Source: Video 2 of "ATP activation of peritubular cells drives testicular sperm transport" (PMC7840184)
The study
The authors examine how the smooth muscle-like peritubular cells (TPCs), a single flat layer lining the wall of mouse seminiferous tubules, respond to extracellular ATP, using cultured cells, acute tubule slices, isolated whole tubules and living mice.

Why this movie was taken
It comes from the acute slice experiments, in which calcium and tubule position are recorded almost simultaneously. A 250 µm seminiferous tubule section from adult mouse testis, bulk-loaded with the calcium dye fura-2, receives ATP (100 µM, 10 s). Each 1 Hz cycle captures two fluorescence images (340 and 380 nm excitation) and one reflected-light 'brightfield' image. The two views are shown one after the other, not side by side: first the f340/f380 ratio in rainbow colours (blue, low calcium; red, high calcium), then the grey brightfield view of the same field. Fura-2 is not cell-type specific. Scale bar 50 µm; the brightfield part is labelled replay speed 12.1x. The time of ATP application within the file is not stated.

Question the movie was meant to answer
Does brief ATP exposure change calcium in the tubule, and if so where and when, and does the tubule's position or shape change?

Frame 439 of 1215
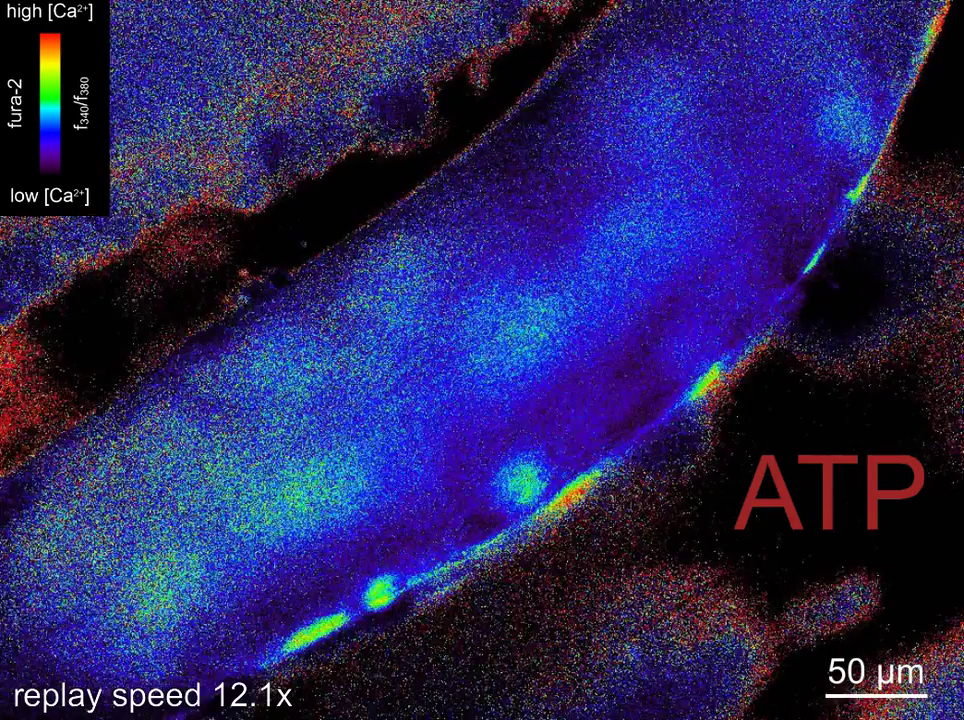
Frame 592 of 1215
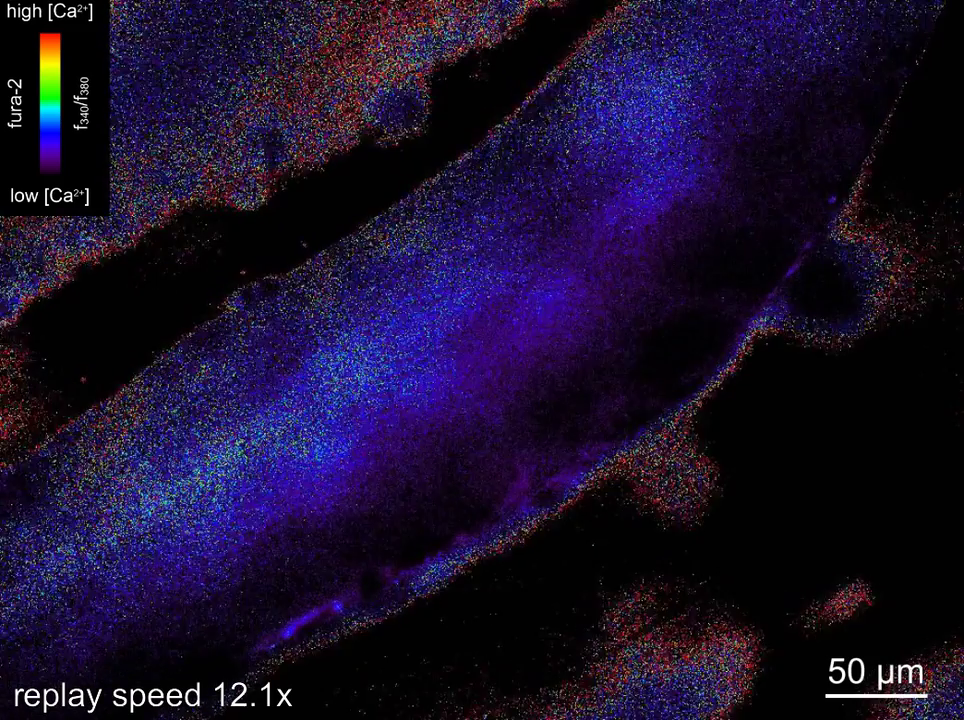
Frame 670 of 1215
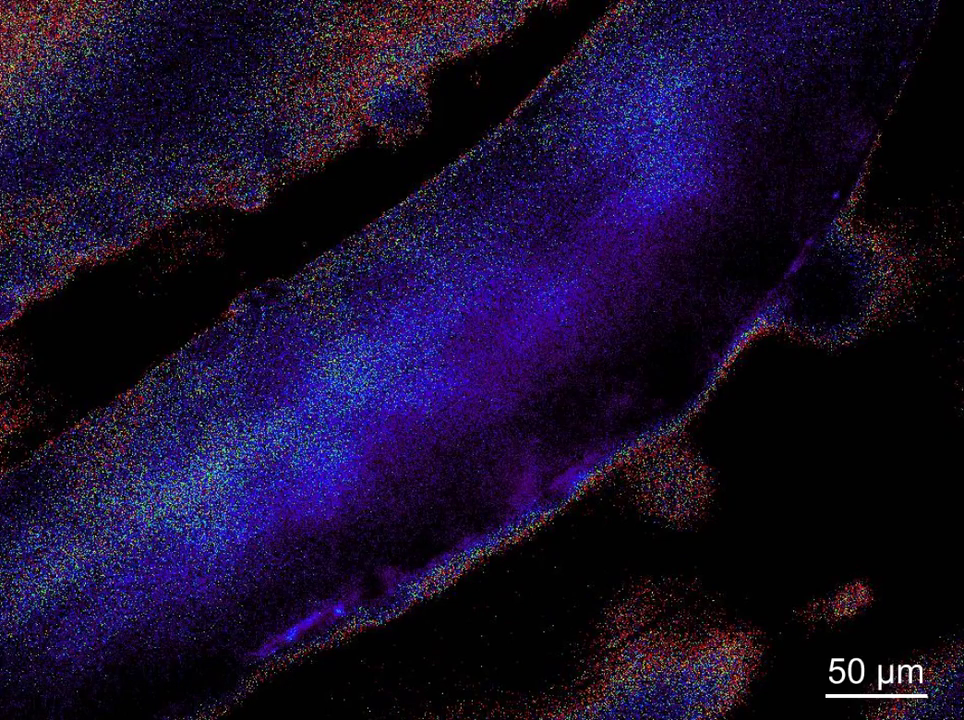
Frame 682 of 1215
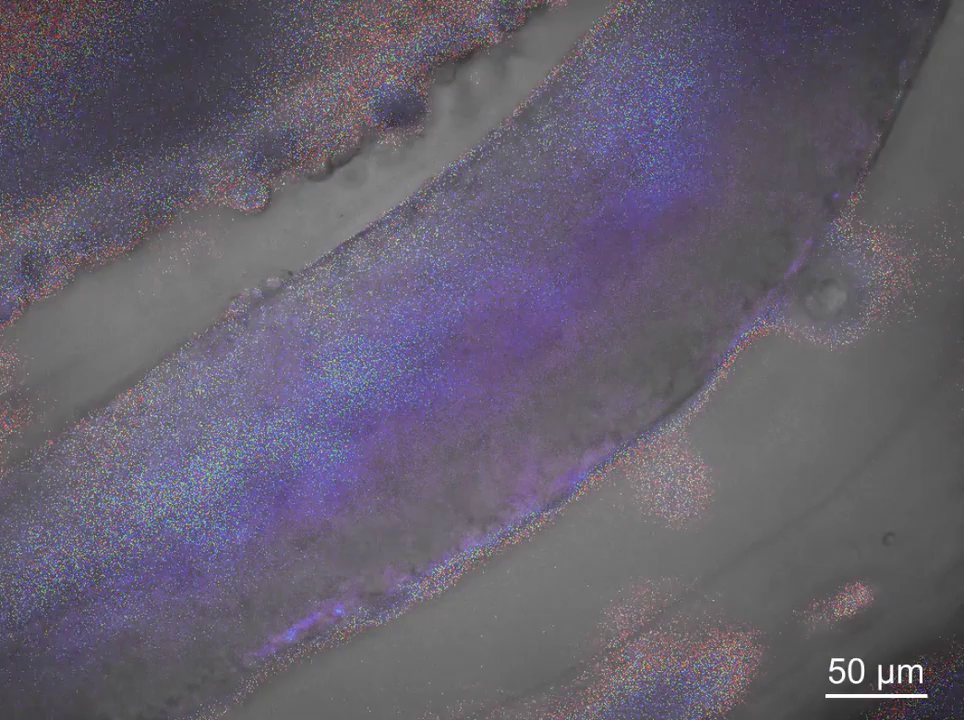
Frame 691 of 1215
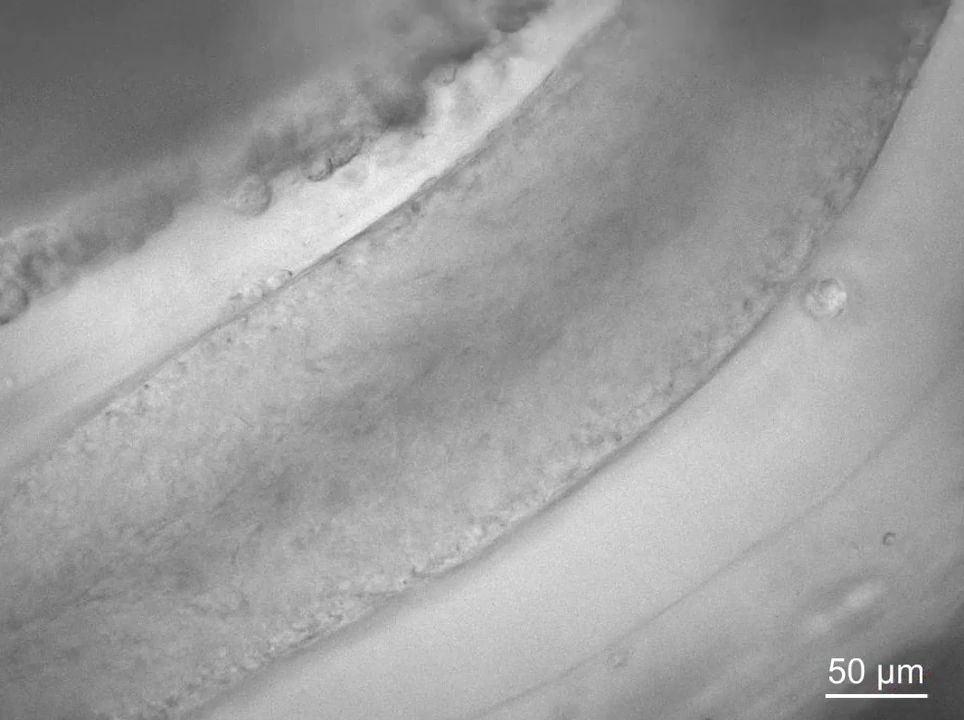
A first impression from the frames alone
One-sided lengthwise shortening on the convex wall may unbend the tubule, explaining why both walls shift the same way without narrowing. The only distinct responding cells lie on the convex side of the bend. Neighbouring bright profiles draw together along the wall (about 145 to 120 µm in the notes) and both walls shift toward the concave side, with little loss of width. Shortening the outer side of a bent tube should straighten it and move both walls in just this direction. Circular squeezing would instead bring the walls together. Rodent TPCs are known to contain both circular and longitudinal actin bundles, so this response may be mainly longitudinal. At frame 1000 the curvature does not fall evenly, as a sharper corner forms near the upper end, so the mechanism is inference.

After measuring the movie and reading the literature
ATP shortens one tubule wall without straightening it
In two of two sliced sperm-producing tubules that could be tracked, ATP made one wall shorten lengthwise in the image several times more than the other, and in the one bent tubule this went with a slightly tighter bend rather than the straightening that had been proposed.

The first reader proposed that ATP shortens only the convex wall of this bent seminiferous tubule and that this straightens it, carrying both walls toward the inside of the bend. The first half largely stands; the second does not. Several tests could not be run: there is no z-stack, no ATP-free perfusion control in these movies, no actin staining and no oppositely curved tubule. The mechanism is therefore inference.

Before ATP the walls are still. By brightfield frame 1000, tissue just inside the convex wall has drawn together lengthwise by 8%, or about 6% without the poorly focused top end; the concave wall changes by about 1%. Tracking backward returns the points to within 1 µm. Two calcium-bright profiles also approach, from 143 to 121 µm. Both walls shift the same way by 5-16 µm with little change of width.

A bent beam shortened on its outer side should straighten, here by about 9 degrees (inference). Instead convex turning rises from 22.7 to 25.3 degrees and the concave sagitta from 8.7 to 12.1 µm; two other readings are unchanged, and none shows clear straightening. Edge detection and curve fits also show tightening. Cross-sections do converge on the convex side, so the tissue shears while its outline does not unbend. In Fig. 3A both walls move toward the wall with the outlined responding cells, the opposite of Video 2.

Unequal shortening is seen in 2 of 2 trackable slice tubules. In Video 3 one wall shortens 5.5, 10.8 and 13.1% at 10, 100 and 1000 µM ATP, the other 0.2, 1.5 and 2.8%. These are repeated doses in one tubule; a weaker tracking run gave smaller values, and strain on the second wall is locally mixed. Both walls there show calcium signals, so unequal shortening need not mean one-sided activation. Attachment or cutting could cause the asymmetry.

Drift and perfusion are unlikely: the null is flat, motion begins with calcium, and store depletion nearly abolishes it in the paper. Tilt is the serious rival: sharpness falls on parts of both walls.

The paper shows moved contours but reduces movement to average displacement magnitude. Rat myoid cells carry an orthogonal actin meshwork, making lengthwise contraction unsurprising. What remains new is modest: wall-by-wall strain in two cut, embedded tubules, and rejection of unbending in the one bent tubule tested.

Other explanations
1. One-sided shortening unbends the tubule (first reader). For: unequal shortening and converging cross-sections; in Video 3 the left wall, which shortens more, also curves more in the predicted sense (10.8 to 14.9, 18.4 and 21.3 deg). Against: the Video 2 bend tightens or stays equal by every measure; the Video 3 right wall is inconsistent (-2.2 to -3.6, +3.9, -10.8 deg; 100 µM includes badly tracked points); in Fig. 3A both walls move toward the wall with the outlined responding cells, whereas in Video 2 they move away. 0.07.

2. Tilt or out-of-plane motion foreshortens the wall. For: dark patch entering upper right, local strain -21%, sharpness there 1.22 to 0.57; sharpness also falls 1.36 to 0.83 and 1.56 to 1.09 on the concave wall and 1.92 to 1.51 at the left convex end. Against: 6% needs ~20 deg of tilt (inference); shortening stays 6% without the top points; the concave wall also loses sharpness yet hardly shortens. Contributor likely; main cause 0.25.

3. Purely circular squeeze. For: narrowing mid-field in Video 2 and up to ~10% in Video 3. Against: both walls move the same way and one shortens; an incompressible tube would lengthen. Sole cause 0.07; contributor likely.

4. Perfusion pressure or drift. For: agarose control points moved 1-5 µm; perfusion geometry not visible. Against: flat null (0-0.7 µm); onset with calcium, slow recovery; CPA store depletion nearly abolishes contraction in the paper (Fig. 4D,G). 0.05.

5. Tracking artefact. Against: forward-backward error below 1 µm, parameter sweep, ~1% on the other wall by the same method. 0.03.

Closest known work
Nearest opened: PMC7840184 (source, passages and figures): same experiment and visible contour shift; it gives no wall length or curvature. Left as new: only the wall-by-wall strain numbers in two of its movies, and the failure of unbending in one.
PMC5344232 (opened at matching passages): rat myoid cells show an orthogonal actin meshwork, reorganised into central rings by HGF. Makes contraction along the tubule expected; no live wall shortening in the passage read.
PMC13399359 (opened at matching passages): 2026 follow-up on cell-type calcium signals; contraction periods are removed as movement artefacts, no wall strain found.
PMC3765674 (not opened, abstract only): video microscopy of tubule contractility under cGMP drugs.
Losinno et al. 2012 and Tripiciano et al. 1996, cited by the source, were not found in the searches and not read; they may contain relevant measurements.

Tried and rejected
Dense optical flow was used for orientation only (clean null, unreliable vectors near the left border). Calcium profile D jumped to another profile after frame 448 and is not used. Concave-wall calcium could not be scored, since its band is noisy before ATP (90th percentile 0.41-0.45); 'only convex cells respond' remains a visual judgement. The first Video 3 tracking had correlations down to 0.37 and gave left shortening of 5.4% at 100 and 8.1% at 1000 µM; it was replaced by a wider-search, forward-backward-checked run, where the 100 µM right wall rests on 11 of 13 points. The 1 µM value (left 1.4%, right 0.3%) was not rechecked. Video 3 right-wall bending changed sign between doses. Agarose controls moved 1-5 µm by frame 1000, so the surround is not a fixed reference; length ratios do not depend on it.

